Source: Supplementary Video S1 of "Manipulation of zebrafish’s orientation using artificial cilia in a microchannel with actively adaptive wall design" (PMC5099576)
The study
The authors build a microchannel meant to hold anaesthetised zebrafish, 1 to 6 days post-fertilization (d.p.f.), for imaging. Magnetic artificial cilia (magnetic particles in PDMS) touch the fish and are tilted by external coils. A side wall can be pushed inwards by a heated shape memory alloy wire to fit fish of different sizes.

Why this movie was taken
It shows the device in use on a live fish. After a title card, an on-screen label reads "Stepwise orintation control of zebrafish at 5 d.p.f." (spelling as shown). The view is a single greyscale panel, apparently transmitted light, of one larva lying lengthwise in the microchannel. The line is transgenic gata1:DsRED (red blood cells), but no fluorescence is evident in the frame seen. The paper does not say whether the wall was activated in this clip, and only the title card and last frame were checked, so other segments are possible. No scale bar or clock is seen; frame interval and playback speed are not stated.

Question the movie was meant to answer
How, if at all, does the position or orientation of the larva change while the cilia are operated?

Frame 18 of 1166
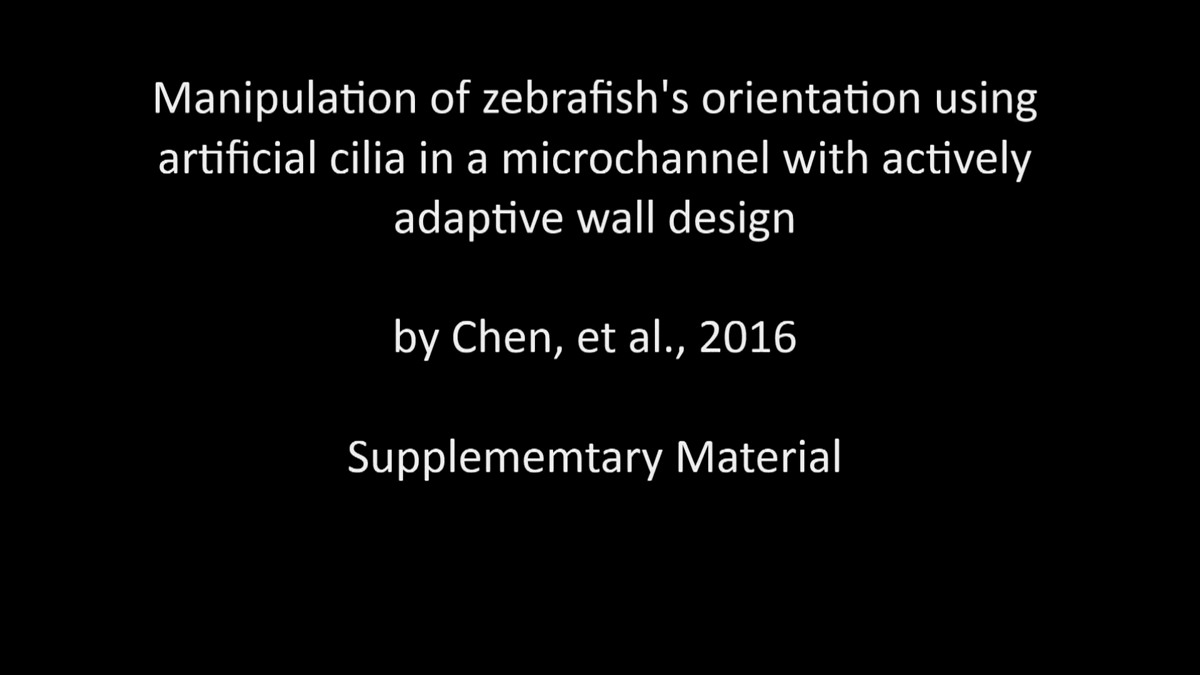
The system is a zebrafish larva, expected at 5 d.p.f., held under anaesthesia in a narrow channel. At this age larvae generally have a working two-chambered heart, circulating red cells, a stiff notochord flanked by segmented trunk muscle, pigmented eyes, a shrinking yolk and usually an inflating swim bladder. An awake larva keeps its back uppermost using vestibular input from the inner ear, together with fin and trunk movements. Anaesthetics such as tricaine block voltage-gated sodium channels, so nerves stop driving the muscle and this righting control is lost while the heart normally keeps beating. The fish then behaves largely as a passive, flexible body, whose roll depends on buoyancy, gravity and contact forces.

The experiment tests whether magnetically tilted artificial cilia, rubbing against the skin, can turn such a body about its long axis in steps. Eyes, swim bladder, yolk and the pigment stripes should serve as landmarks to separate true roll from sliding or bending, and an abrupt tail flick would suggest the fish's own muscle acting. The gata1:DsRED line marks red blood cells, though orientation can be read without it.

The larva's starting state is still unknown, because this frame is only the title card and shows no animal.

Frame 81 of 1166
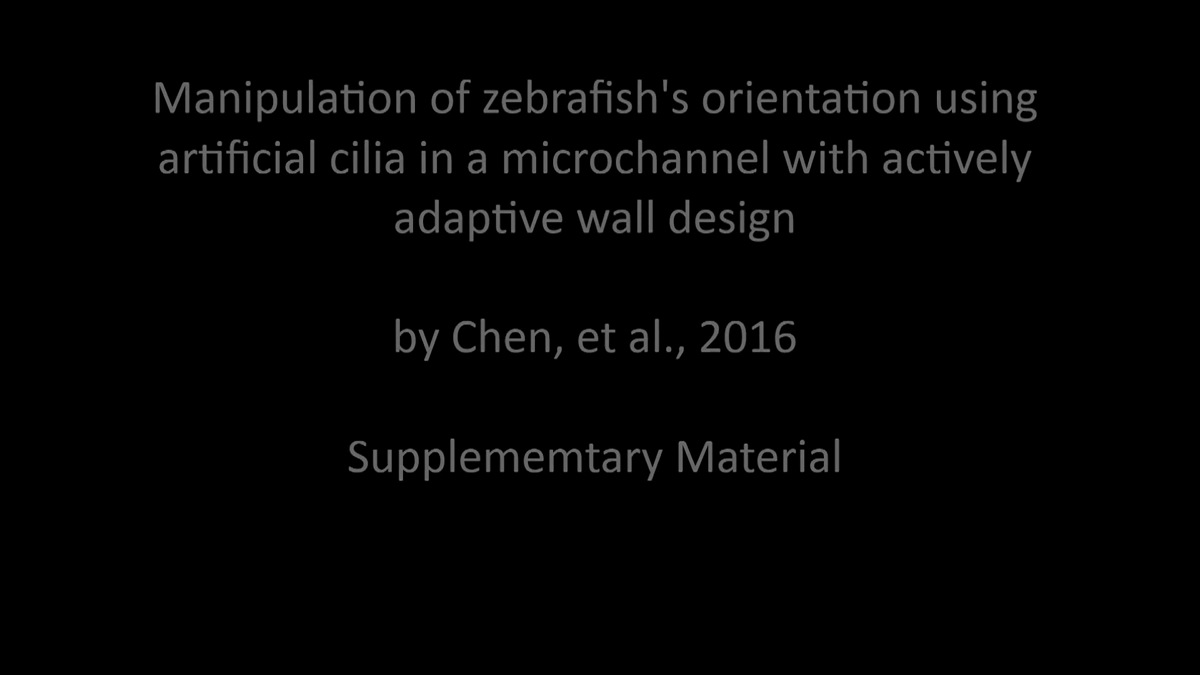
The larva has still not come into view, so nothing can yet be said about its posture, its depth of anaesthesia or its response to the cilia. Only the title card has been shown, and it is now fading out as an edit rather than as any change in the animal or its illumination.

The first view of the fish will matter most as a baseline: whether it lies on its side, back or belly before the cilia move sets the reference for every later step. An anaesthetised larva with an inflated swim bladder often drifts off its upright posture, because the gas sits below much of the denser trunk and active balancing has stopped, so a tilted starting position would not by itself show that the cilia had acted.

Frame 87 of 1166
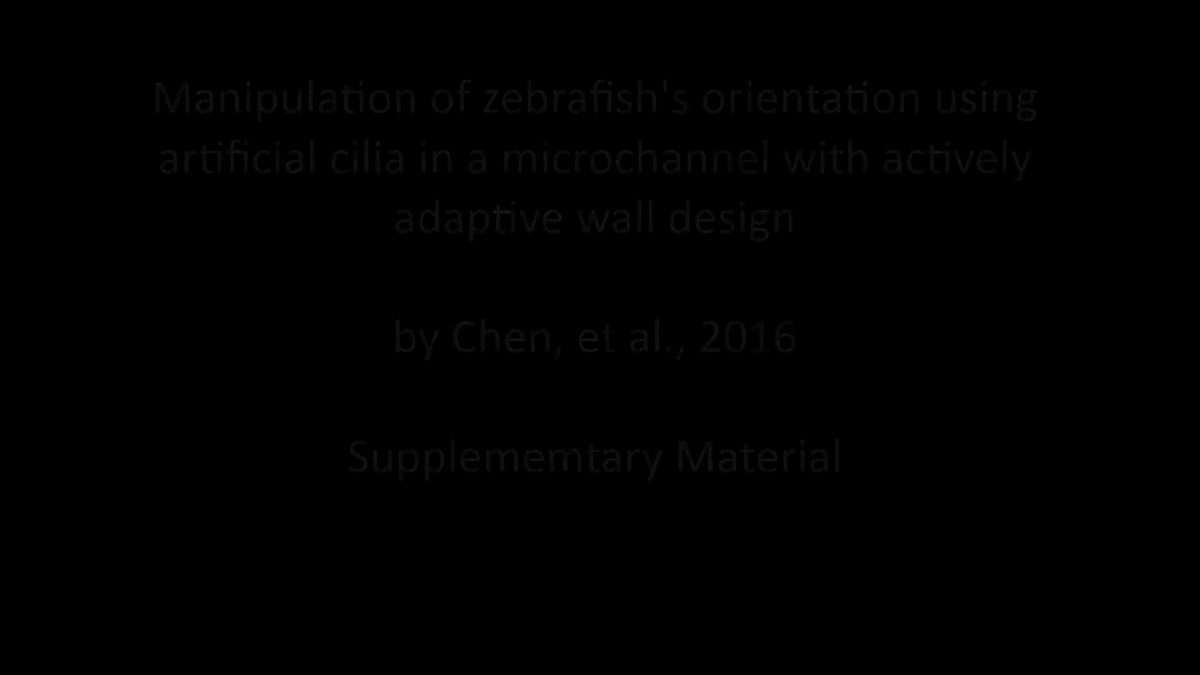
The larva is still out of view, so this interval adds nothing about its posture, heartbeat or response to the cilia; only the title card is finishing its fade, and even the brightened frame shows no fish or channel emerging beneath it.

The footage that follows need not begin at the animal's true resting state, because the larva must already have been anaesthetised and loaded, and handling or contact with the cilia may have rolled it beforehand. The useful reference will therefore be the larva's posture in its first clear view, compared with its posture after each step. If the anaesthetised body is turned by contact alone, it should probably stay where it is left between steps, held by friction with the cilia and walls; a drift back would instead point to buoyancy or to elastic recoil of a twisted trunk.

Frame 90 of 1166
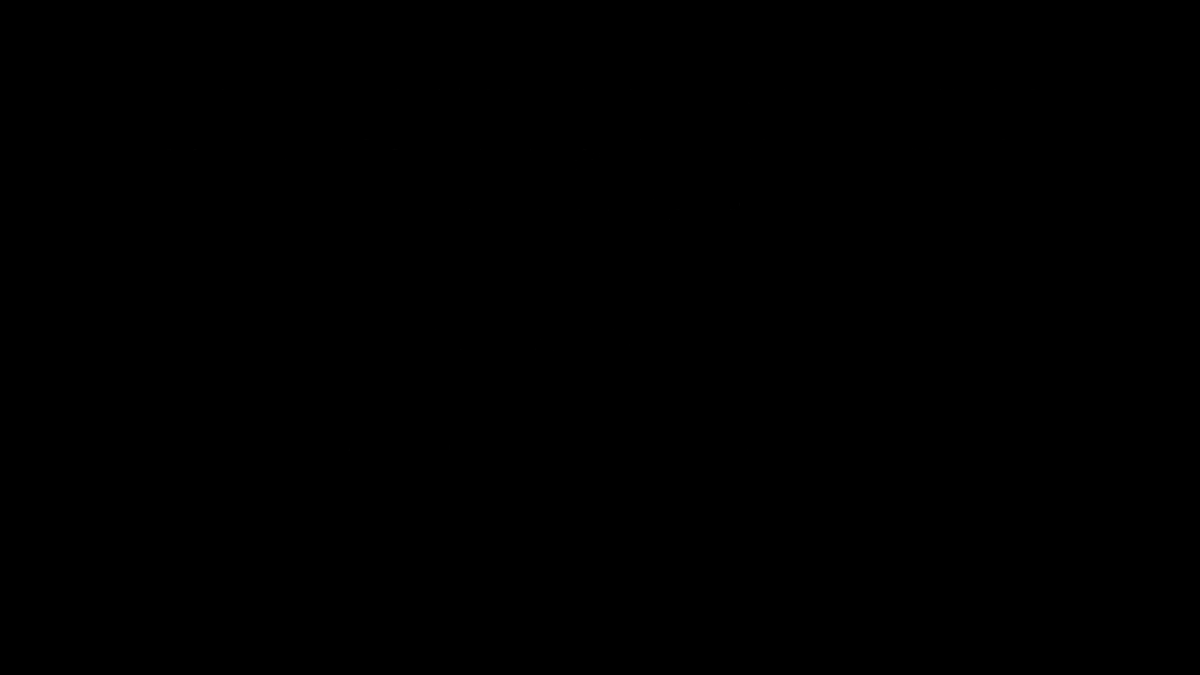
The larva is still unseen: the title has gone and the frame is now fully black, an edit between segments, so it says nothing about the animal's posture, circulation or response to the cilia. Nor should the darkness be read as a fluorescence view lacking gata1:DsRED red cells.

When the fish appears, the two eyes should give the most sensitive reading of roll. They sit on opposite sides of the head, so in a larva lying squarely on its side they nearly overlap, while in one seen from the back or belly they stand apart on either side of the midline. Comparing the head with the trunk will also matter: the notochord resists shortening and bending more than twisting, so cilia that grip only part of the body could probably turn that region ahead of the rest.

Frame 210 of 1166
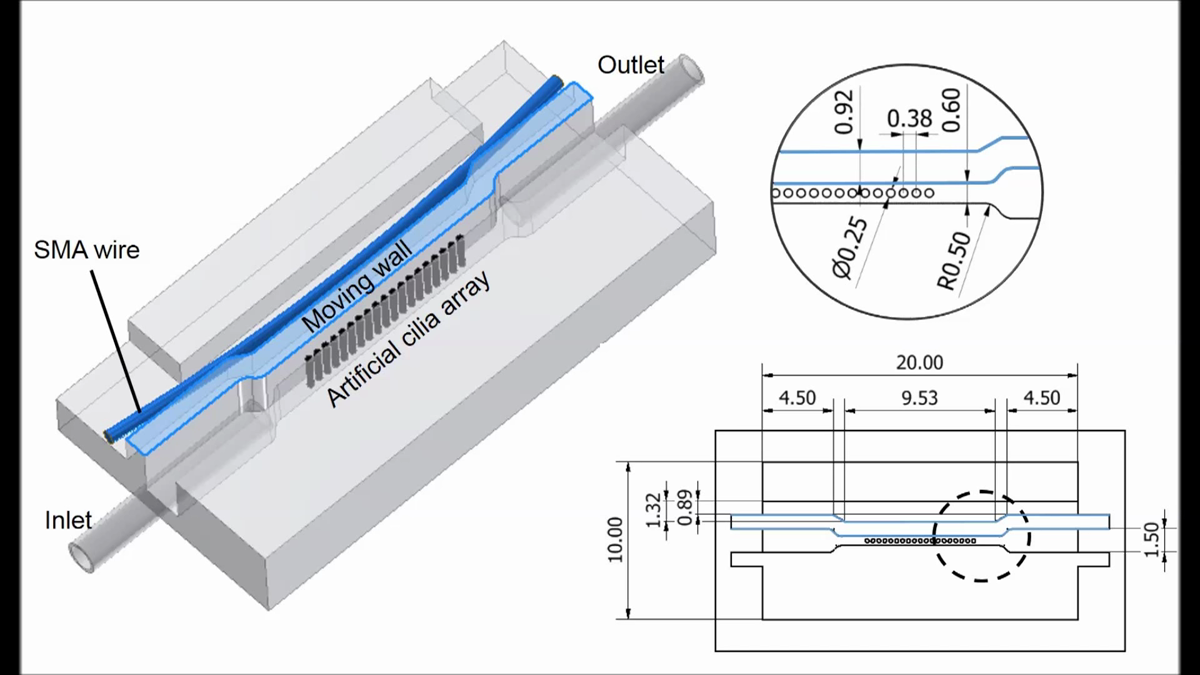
The larva is still not in view; a static design drawing appears and stays unchanged, so it shows the forces the body could meet rather than any response. If its unlabelled dimensions are millimetres, the cilia row spans roughly 7 mm, whereas a 5 d.p.f. larva is typically about 4 mm long. Head, yolk region and tail could therefore all lie over cilia, which somewhat weakens my earlier idea that only part of the body would be gripped, although the tapering tail may still make poorer contact.

The channel is drawn 0.60 wide, close to a larval head's width, with the cilia standing in the middle of it. The larva therefore probably rests on the cilia tips, so that a sideways tilt drags skin beneath its long axis and rolls it, while a lengthwise tilt would mostly slide it. The moving wall could limit sideways drift, but the drawing does not show it being activated.

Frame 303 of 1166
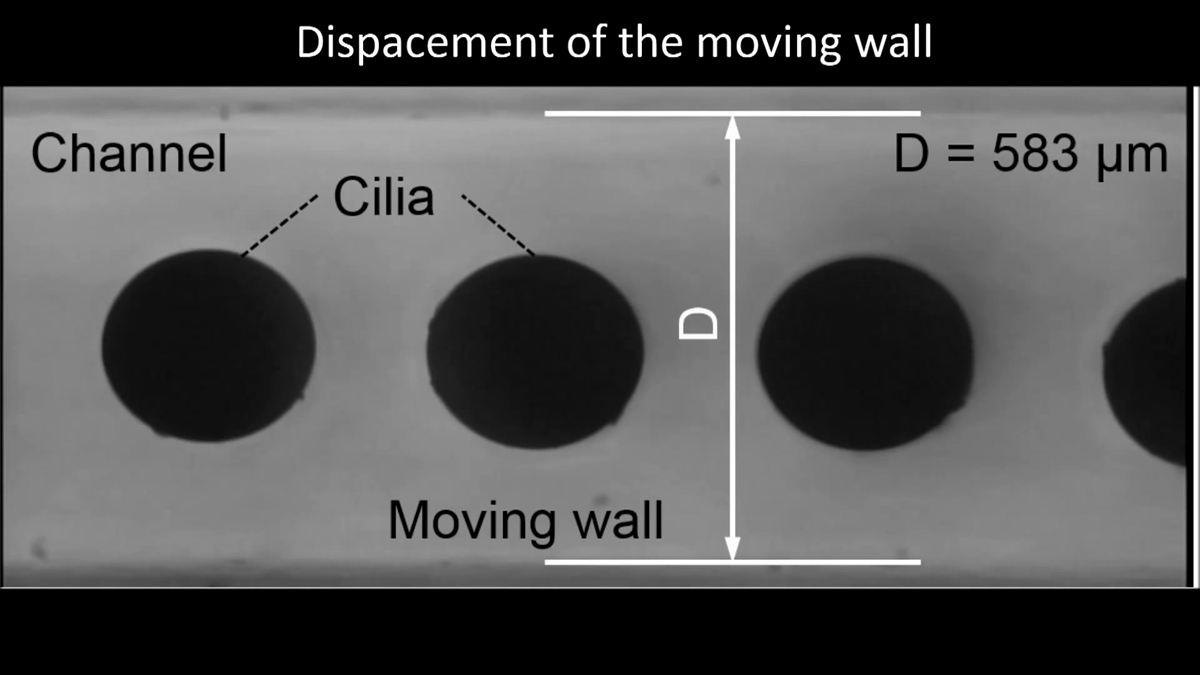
The larva is still absent, so this interval tests the space that would confine it: the moving wall narrows an empty channel in small steps, from a labelled 600 to 583 µm, about 3%. The cilia stay upright and are seen end-on, so they are not yet being tilted. Their size and spacing fit the earlier drawing being in millimetres, which supports my estimate that the row could underlie a whole larva. My earlier remark that no wall activation is shown now needs updating, although this says nothing about activation with a fish inside.

For a 5 d.p.f. larva, a gap this wide is close to the head's width across the eyes, while the trunk and tail are much narrower. Closing the wall would therefore probably steady the head first. Too much pressure could resist roll or, if it reached the heart and yolk region, hinder circulation. The wire's heat could also speed the heartbeat if it reached the fish.

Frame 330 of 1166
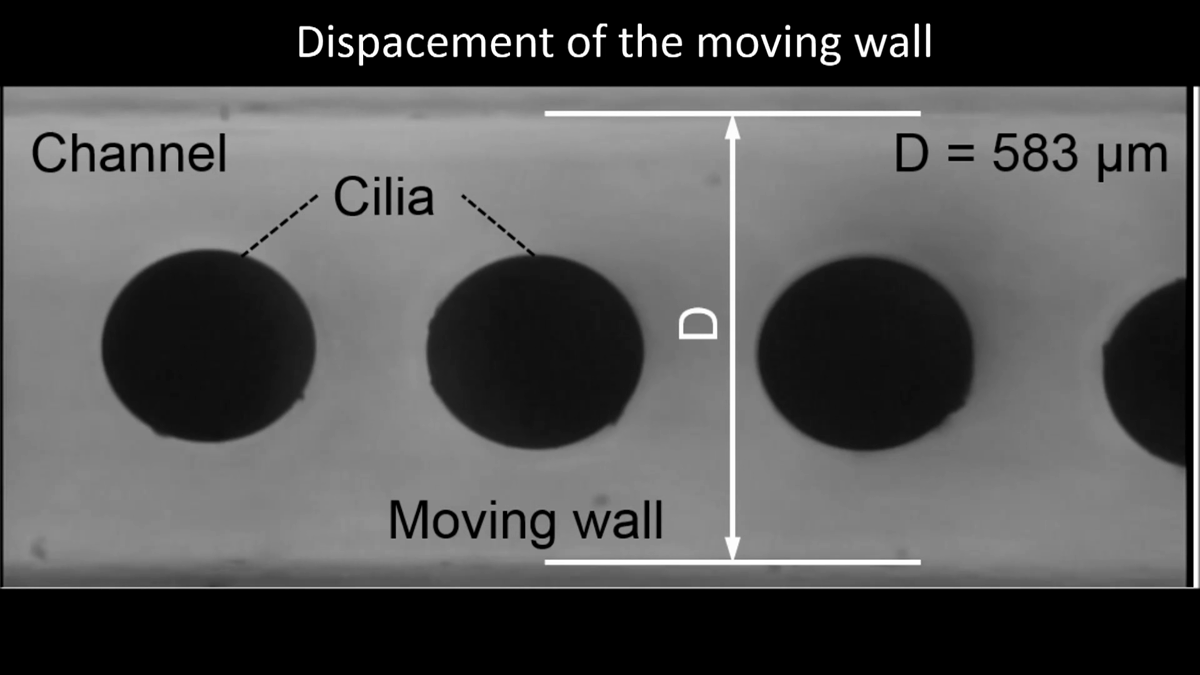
The larva is still absent and the empty channel does not change: the gap stays at the labelled 583 µm and the cilia remain upright. This could be a real pause at the end of the wall's travel or simply a held image, so it cannot show how steadily the wall would grip a living fish.

Against that labelled gap, each cilium is roughly 250 µm across, about as wide as a 5 d.p.f. larva's trunk usually is. Muscle segments at this age are typically around 100 µm long, so each tip would probably press on two or three of them at once. That would spread the load over the thin skin and muscle beneath, making local damage or pinched trunk vessels less likely than with a narrow probe. Whether this contact can roll the body remains untested until a fish is in place.

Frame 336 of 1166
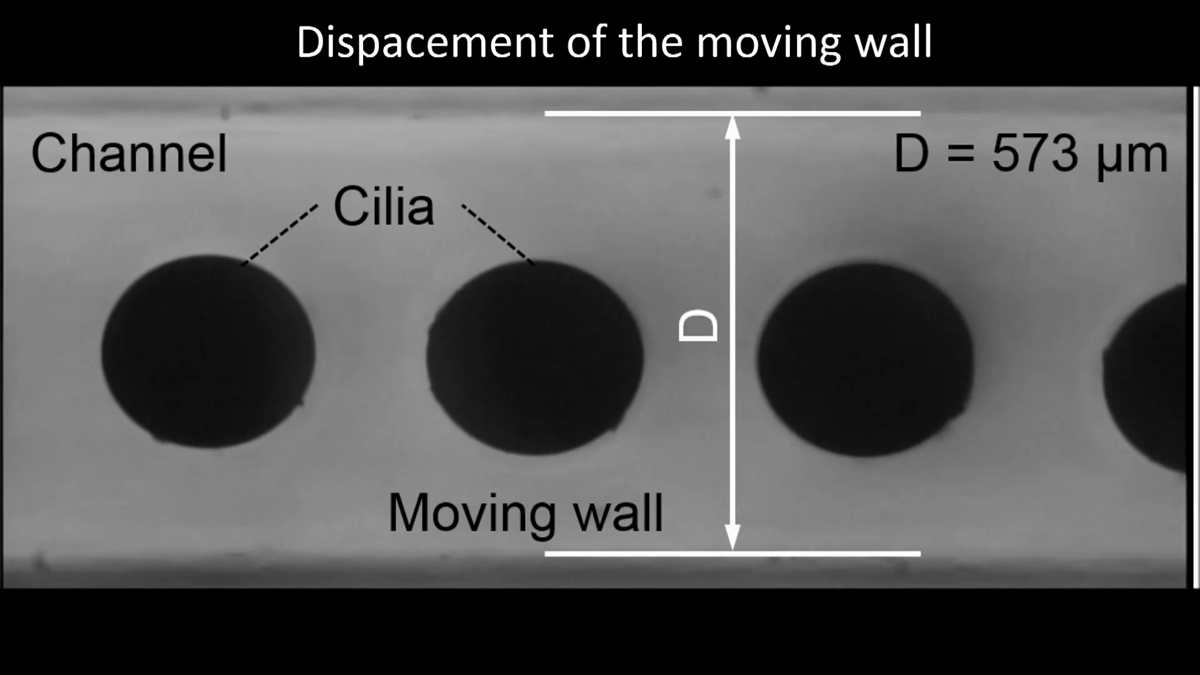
The larva is still absent, and the empty space that would hold it narrows again, from a labelled 583 to 573 µm. Closure from the starting 600 µm is now about 4.5%, so my suggestion that 583 µm might be the end of the wall's travel was wrong. The cilia stay round and end-on, so they are still untilted. They sit slightly nearer the moving wall, by less than 10 µm, through either slight floor deformation or image realignment. Such an offset is small beside a trunk about 250 µm wide and would probably alter contact little.

The new gap appears between consecutive frames and then holds, which may be an edit between stills, so the wall's real speed is unknown. For a fish, speed would matter: a sudden squeeze could stimulate skin touch endings and lateral-line hair cells, and if anaesthesia were light could provoke a tail flick, whereas slow closure would more likely let soft tissue settle.

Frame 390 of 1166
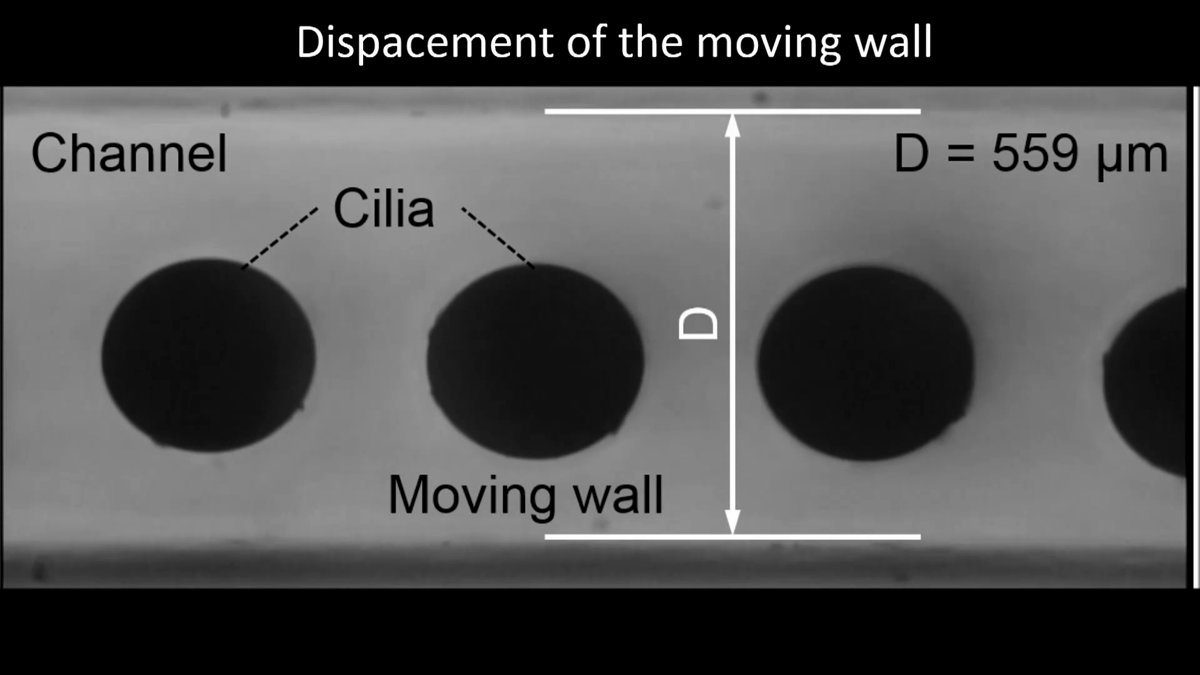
The larva is still absent, so this shows only how tightly the channel could fit it. The gap closes once more, from a labelled 573 to 559 µm, then holds, for a total narrowing of 41 µm or about 7%. That is probably on the order of the difference in head width between sibling larvae, so the wall looks suited to fine fitting at 5 d.p.f. A trunk near 250 µm wide would still not be gripped.

The cilia remain upright and round, but as the wall advances they lie increasingly off the channel's midline, by roughly 50 µm toward the moving wall. I earlier treated the shift as minor, but measured from the midline it is not. If the walls centred the head and the stiff notochord kept the trunk in line, the cilia would press beside the body's midline, which could make roll easier in one direction than the other. This needs testing with a fish.

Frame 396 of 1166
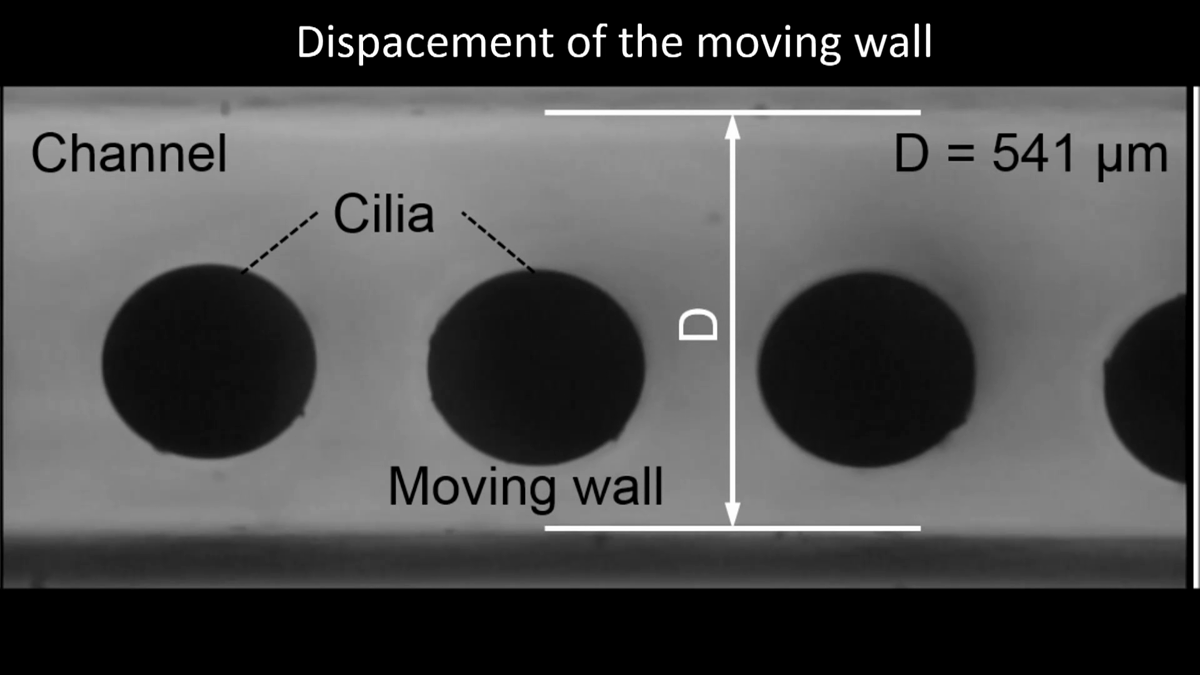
The larva is still absent, so the empty channel shows only how much confinement it could meet. The wall takes its largest step yet, from a labelled 559 to 541 µm, then holds, bringing total closure to 59 µm, about 10%. The cilia stay round and upright but lie slightly closer to the moving wall, now roughly 60 µm off the midline. Because marks on the opposite wall hardly move while the cilia shift, elastic deformation of the soft floor now looks more likely than the image realignment I allowed earlier.

For a fish, this fit would probably depend on its roll angle. A 5 d.p.f. head is not round in cross-section: the eyes usually make it broad in back or belly view, and the width across the channel changes as it turns. A gap that steadies one posture could therefore resist rolling into another, so the wall might need to ease before the cilia act.

